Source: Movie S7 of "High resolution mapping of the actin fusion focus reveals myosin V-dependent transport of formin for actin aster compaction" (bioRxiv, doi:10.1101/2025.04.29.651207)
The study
The authors map proteins at the fission yeast (Schizosaccharomyces pombe) cell-cell fusion site and study how the formin Fus1, which assembles actin filaments, and the myosin V motor Myo52 relate to each other.

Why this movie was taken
Fus1 is normally made only during mating. Here, vegetative (non-mating) cells express a chimera, Fus1ΔIDR-FUS LC-27R-sfGFP, in which the disordered region of Fus1 is replaced by an aggregating FUS variant; it forms small foci in these cells. Myo52 is tagged with mScarlet-I. No drug treatment is stated. Left panel: green, taken to be the Fus1 chimera; middle: magenta, taken to be Myo52; right: merge (colours inferred, not labelled). Widefield fluorescence, one image about every 0.6 s; the file has 36 frames, with no clock in the frames seen. Scale bar 2 µm. Any yellow or cyan arrowheads were added by the authors to point to magenta dots. The identification rests on the file's caption and order.

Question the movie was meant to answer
How do the Fus1 and Myo52 signals behave over time, each alone and relative to each other?

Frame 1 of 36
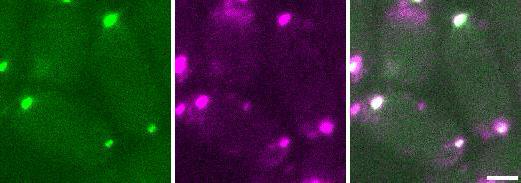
These are vegetative fission yeast cells carrying a machine that normally belongs to mating. In mating cells, Fus1 nucleates and elongates actin filaments from their barbed ends and gathers at the fusion site in one focus, while Myo52, a barbed-end-directed myosin V, brings secretory vesicles along those filaments. In vegetative cells Myo52 normally runs on other formins' actin, delivering cargo to growing poles and the division site. Here the Fus1 chimera, clustered by its FUS-derived segment, could form an extra actin-nucleating centre. Full-length Fus1 made in vegetative cells does form a focus that recruits Myo52, and depolymerizing actin displaces the motor but not the formin (PMC9671092). The movie asks whether the two proteins move together or Myo52 arrives and leaves separately.

At the start, the chimera is already condensed into a few compact foci over a faint cytoplasmic pool, and Myo52 is concentrated at nearly all of them. That fits motors collecting where barbed ends are focused, though one frame cannot exclude direct binding or shared cargo. Myo52 also gathers without a compact chimera focus: as a broad band across the end of the upper-left cell, probably its ordinary polar or division-site pool, and as one small dot in the interior of the lower cell. That dot is probably a motor cluster, perhaps on a vesicle; whether it is in transit is not yet known.

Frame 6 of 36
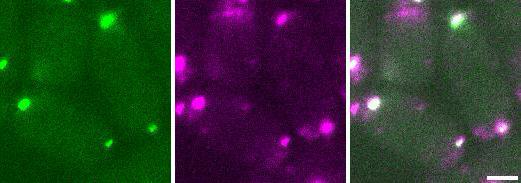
The chimera foci hold together and keep their Myo52 over these roughly 3 seconds, so the motor-rich sites outlast the time a myosin V usually needs to cross a micron. Two foci, the large upper one and the left one in the lower cell, each creep about 0.2 µm. Myo52 shifts with the chimera both times, while the two foci at lower right barely move, so this is not whole-field drift. The shared motion suggests that formin cluster and motors form one physical unit, perhaps tugged by motors on actin or jostled in the cytoplasm.

Myo52 without chimera behaves differently. The solitary interior dot fades and blurs but advances only about 0.1 µm toward the left focus, which weakens my earlier suggestion that it was in transit: it may be tethered, diffusing or leaving focus. Beside the far-right focus, the Myo52 haze gathers into a more distinct patch slightly farther from the chimera, possibly a cluster of motor-bound vesicles; the cargo is not labelled.

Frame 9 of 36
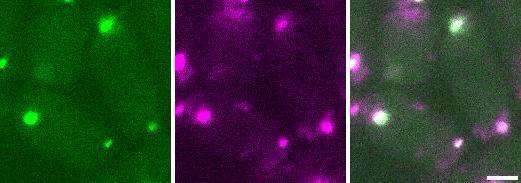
The left focus in the lower cell breaks from its slow creep into a directed run. The chimera travels about 1 µm from the cell's edge deeper into the cytoplasm in 1.8 seconds, roughly 0.5 µm/s in fairly even steps, a speed and persistence that fit actin-based transport better than random jostling. Either motors haul the cluster along a cable or its own growing filaments push it. Its Myo52 follows the same path about 0.2 µm behind. That gap is only what the cluster covers in about a third of a second, so exposing Myo52 slightly before the chimera in each image pair would produce it, and it need not mean that motors trail the formin. The shared path is the firmer result: formin and motors travel as one unit.

The upper focus, in a different cell, drifts about 0.3 µm with its Myo52 and is gathering speed, while the two lower-right foci hardly move, so movement is set locally and not by drift of the whole field. The interior Myo52 dot persists in place, favouring tethering over transit. The patch beside the far-right focus spreads out again, so its gathering was transient.

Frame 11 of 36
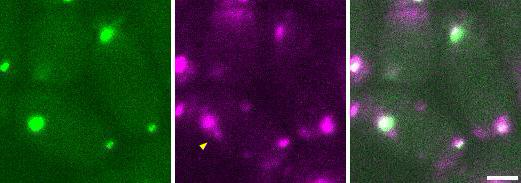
The left focus continues its run but slows: the chimera advances about 0.3 µm, then 0.2 µm, and the Myo52 gap shrinks with the speed, from about 0.25 to 0.17 µm. That is what a small time offset between the two exposures predicts. The chimera spot also broadens as it moves, so the run probably has a component in depth.

Myo52 now appears as a small lobe on the leading side, about 0.8 µm beyond the chimera's centre, with no matching chimera signal. It is absent one frame earlier and joined to the main cluster by a faint bridge. This marked lobe could be motors leaving along actin, motors arriving, or material entering focus; departure would require roughly 1–2 µm/s, fast but plausible for a myosin V. A timing offset cannot explain it, because it lies ahead of the chimera and is a separate object. Motors ahead are compatible with hauling along another cable, though nothing yet shows they bear load.

The upper focus now runs too, covering about 0.6 µm in two steps, with Myo52 stretched along the path and about 0.2 µm behind, the same speed-dependent gap. The lower-right foci and solitary Myo52 dot remain nearly stationary, so movement still varies between sites.

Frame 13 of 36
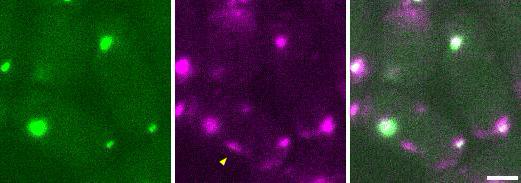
Myo52 is leaving the left cluster, so the forward lobe was most likely a departure. The motor dot pinches free and runs about 0.8 µm, then 0.6 µm, at roughly 1 µm/s. It ends nearly 2 µm from the chimera, slightly stretched along its path. This steady run fits motors carrying vesicles on actin and is too straight for free diffusion. No detectable chimera goes with it, so Myo52 can separate from the formin aggregate, and the Myo52 left behind is dimmer.

The dot heads along the side of the lower cell toward the opposite pole, where the small Fus1 focus and a crescent of Myo52 lie. Because myosin V walks toward barbed ends, it is probably not using filaments whose barbed ends are held in the cluster it left. A cable with its barbed ends toward that pole, assembled by For3 or by the Fus1 focus there, would fit the direction. The chimera continues the same way at only about 0.2 µm/s, so motors could have been hauling it before some broke loose.

The upper focus slows over another half micron while its Myo52 compacts and closes the gap, as a timing offset between exposures predicts.

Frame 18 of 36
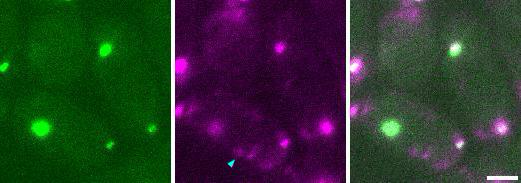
The left cluster is losing its motors in packets while the formin stays put. The first Myo52 dot makes one more step of about 0.8–0.9 µm, then nearly stalls and dims, still more than 2 µm short of the small focus at the far pole. A second, fainter dot appears about 1.2 µm from the chimera at 8.4 s and follows almost the same path at roughly 0.3–0.6 µm/s, closing on the first. Neither carries detectable chimera. A shared route suggests a persistent actin cable along the cell; the second dot probably came from the cluster too, though its detachment is not resolved. The stall could mean a cable end, a tether, or movement out of focus.

Myo52 on this cluster falls by more than a third while the chimera's total signal holds, so retaining Fus1 does not ensure retaining Myo52. Bleaching cannot account for it, because Myo52 on the upper and small foci falls only about a tenth. Blurring is also a poor explanation, because the loss remains when light spread around the spot is counted. The chimera moves about 0.3–0.4 µm farther, settles back slightly and halts, consistent with, but not proving, that the lost motors had been hauling it. The upper focus still creeps with its Myo52, whereas the solitary interior dot has nearly vanished.

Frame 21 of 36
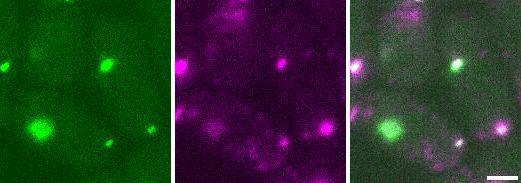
The upper Fus1 chimera focus is moving steadily again, no longer creeping, while the left cluster rests. It covers about 1 µm along the side of its cell in three even steps of roughly 0.3 µm each, near 0.5 µm/s, a pace that suits actin-based transport. Its Myo52 makes the same trip, staying about 0.1–0.15 µm behind. The gap again matches a delay of about 0.3 s, as in the earlier runs, so the separate exposures explain it and motors and formin can be read as one travelling unit.

In the lower cell, the second Myo52 dot stops too. It fades to a faint spot about 0.8 µm short of where the first had stalled, so the two are not seen to meet. The first dot holds its place and brightens again for two images, then is lost within one frame, leaving haze. Two stalls at different points argue against one shared cable end; separate tethers or movement out of focus remain possible.

The resting chimera cluster broadens, suggesting movement in depth, yet its total signal does not fall. Its Myo52 continues to dim, so focus alone does not account for the motor loss. The lower-right foci barely move.

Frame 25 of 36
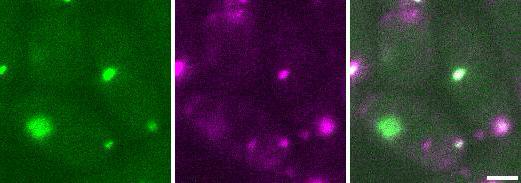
The upper focus is ending its run with formin and motors still together. The chimera advances another 0.6 µm or so, but the steps shrink from about 0.3 µm to almost nothing. Its Myo52 slows in step and ends superimposed, so here the stop needs no visible motor loss. That weakens my idea that the left cluster halted because its hauling motors left; the track could end, or a tether could hold the cluster.

The left cluster stays put and shows the reverse balance: a large, bright chimera with Myo52 now reduced to diffuse haze, about a third of its starting amount. The far-right focus pairs strong Myo52 with a dim, blurred chimera, so motor load does not simply scale with formin amount, although focus may affect both.

In the lower cell, Myo52 haze gathers into a chimera-free dot within about 0.7 µm of where the first departed dot stalled. It may be the same motors in a new place or focal plane, or a fresh cluster; the haze between makes the link unresolved. In the neighbouring cell, the Myo52 patch beside the far-right focus, present since the start, tightens into a dot that barely moves, probably a tethered motor cluster.

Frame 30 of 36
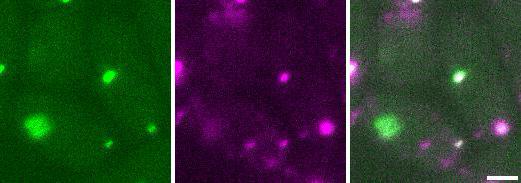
The system has settled into a mostly stationary phase in which each Fus1 chimera cluster keeps roughly the motor load it had. The upper focus shifts only about 0.2 µm, its Myo52 still superimposed, so pairing survives without transport. The left cluster stays put and broad, with only weak Myo52 haze over it. It has not visibly regained motors in these 3 seconds, so the chimera alone does not guarantee rapid Myo52 recruitment. The far-right chimera sharpens beneath strong Myo52, so its earlier dimness was probably partly focus.

Motors without detectable chimera remain more dynamic in brightness than in position. The dot that gathered near the first stall site brightens sharply early in the interval, then holds within about 0.15 µm, so motors or the vesicles they carry are probably held at a fixed place there. At the other end of the lower cell, a faint Myo52 streak lengthens near the bare cluster's starting point, while a separate spot brightens at the edge of the view and shifts about 0.3 µm; no run between them is resolved. The compact Myo52 dot beside the far-right focus also stays in place, favouring tethering, while haze near the lower cell's far pole gathers into another faint dot.

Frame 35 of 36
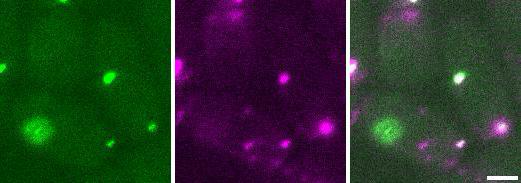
Most formin clusters are still parked, and the motor load stays uneven. The upper Fus1 chimera focus keeps its Myo52 superimposed over these 3 seconds with almost no net displacement. The small lower-right focus shifts only about 0.1 µm together with its Myo52, which brightens there by about a third; that could be motors accumulating or the cluster coming into better focus.

The left cluster broadens and dims into a soft disc in place, more like a cluster moving out of focus than one dissolving. Its Myo52 haze is now almost undetectable. The packets seen leaving still show that motors detach, but whether this cluster holds or regains a modest Myo52 load can no longer be judged through the blur.

Chimera-free Myo52 keeps turning over. The dot near the first stall site stays, probably tethered, while the patch beside the far-right focus fades. A Myo52 dot also reappears over the last 2 seconds within about 0.2 µm of where the solitary interior dot sat before it vanished near 10 s. The same spot losing and regaining signal suggests a fixed site, such as an anchored organelle or a cable attachment, that either moves through focus or is refilled with motors.

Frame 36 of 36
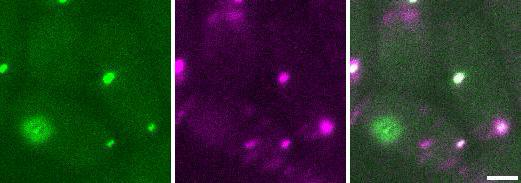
The system ends with its formin clusters parked. Over this last 0.6 s the upper focus and the two lower-right foci keep both chimera and Myo52 in place. The left cluster remains a broad, defocused disc with no distinct Myo52. Only chimera-free Myo52 changes: the returned interior dot dims at its site, while the dot near the first stall site shifts barely 0.15 µm, still consistent with tethering.

Across about 21 s, the chimera stayed in compact, lasting clusters, mostly still but with occasional runs near 0.5 µm/s. Myo52 usually accompanied them, yet also left the left cluster without detectable chimera. A stable formin cluster holding a more exchangeable motor population explains both behaviours. Actin was neither labelled nor disrupted here, so whether motors pull the clusters or growing filaments push them remains open. For full-length Fus1 in vegetative cells, depolymerizing actin displaces Myo52 from the focus (PMC9671092), which makes an actin-based link more likely than direct binding here too.

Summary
Vegetative fission yeast holds the Fus1 chimera in lasting clusters. Fus1 is known to assemble actin filaments and Myo52 to walk along them, so each cluster probably acts as an actin centre that collects motors. At 0 s, nearly every cluster carries Myo52. From about 3 to 6 s, the left cluster runs inward from its cell's edge at about 0.5 µm/s with its Myo52. At 6–7 s, a Myo52 dot breaks away at about 1 µm/s without detectable chimera, heading along the cell toward the opposite pole, and from 8.4 s a second follows nearly the same path. Both stall, about 0.8 µm apart. The chimera halts by about 9 s, and its Myo52 falls to about a third by 14 s while the chimera's total signal holds. The upper cluster, running in bouts, keeps its Myo52 over about 3.5 µm until it parks at about 14 s. The two lower-right clusters barely move, and the far-right one stays Myo52-rich. A few chimera-free Myo52 dots persist; one vanishes near 10 s and returns to the same place by 20 s. Actin was not labelled, so the driving force remains unknown.

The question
Fus1 chimera clusters persist and are mostly still, with occasional runs. Myo52 usually sits on them and travels with them, but it can also leave without detectable chimera. Frames 1–11 show association and shared movement, frames 11–18 show the departures, and frames 18–25 show the upper pair moving and stopping together. The small gap between the signals during runs scales with speed, equivalent to about 0.3 s in both clusters, so it fits sequential exposure and says little about which protein leads. The answer is clear for co-movement and for separation at one cluster. It is partial overall: only one cluster sheds motors visibly, its last seconds are confounded by defocus, and no arrival from outside is resolved. The movie cannot show whether association requires actin, although latrunculin displaces Myo52 from full-length Fus1 foci in vegetative cells (PMC9671092). Nor can it show what the FUS segment contributes, because no comparison strain appears here.

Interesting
First, two Myo52 dots leave the left cluster along nearly one path toward the pole holding another Fus1 focus, perhaps on a shared actin cable with barbed ends there. I am moderately confident in the route and less so in the cable. A companion movie of this study shows a chimera dot moving along a LifeAct-labelled cable, so such tracks exist. Imaging LifeAct alongside both proteins, with latrunculin A or *for3Δ* cells, would test it.

Second, the left cluster stops as its motors leave, but the upper cluster stops with its Myo52 in place. Motor loss may therefore not be needed for arrest; a track end or tether could suffice. Confidence is low, with two clusters and one moving in depth. Tracking many clusters in fast 3D, with *myo52Δ* or motor-dead Myo52, would help.

Third, Myo52 load does not scale with chimera signal: the far-right cluster is motor-rich but modest in Fus1, while the left one ends with much Fus1 and little Myo52. Clusters may differ in active formin, filament number or captured vesicles; full-length Fus1 also forms vegetative clusters that recruit no Myo52 and appear inactive (PMC9671092). I am fairly sure of the mismatch and unsure of its cause. Calibrated z-stacks, a vesicle marker such as Ypt3, and FRAP of Myo52 could separate these.

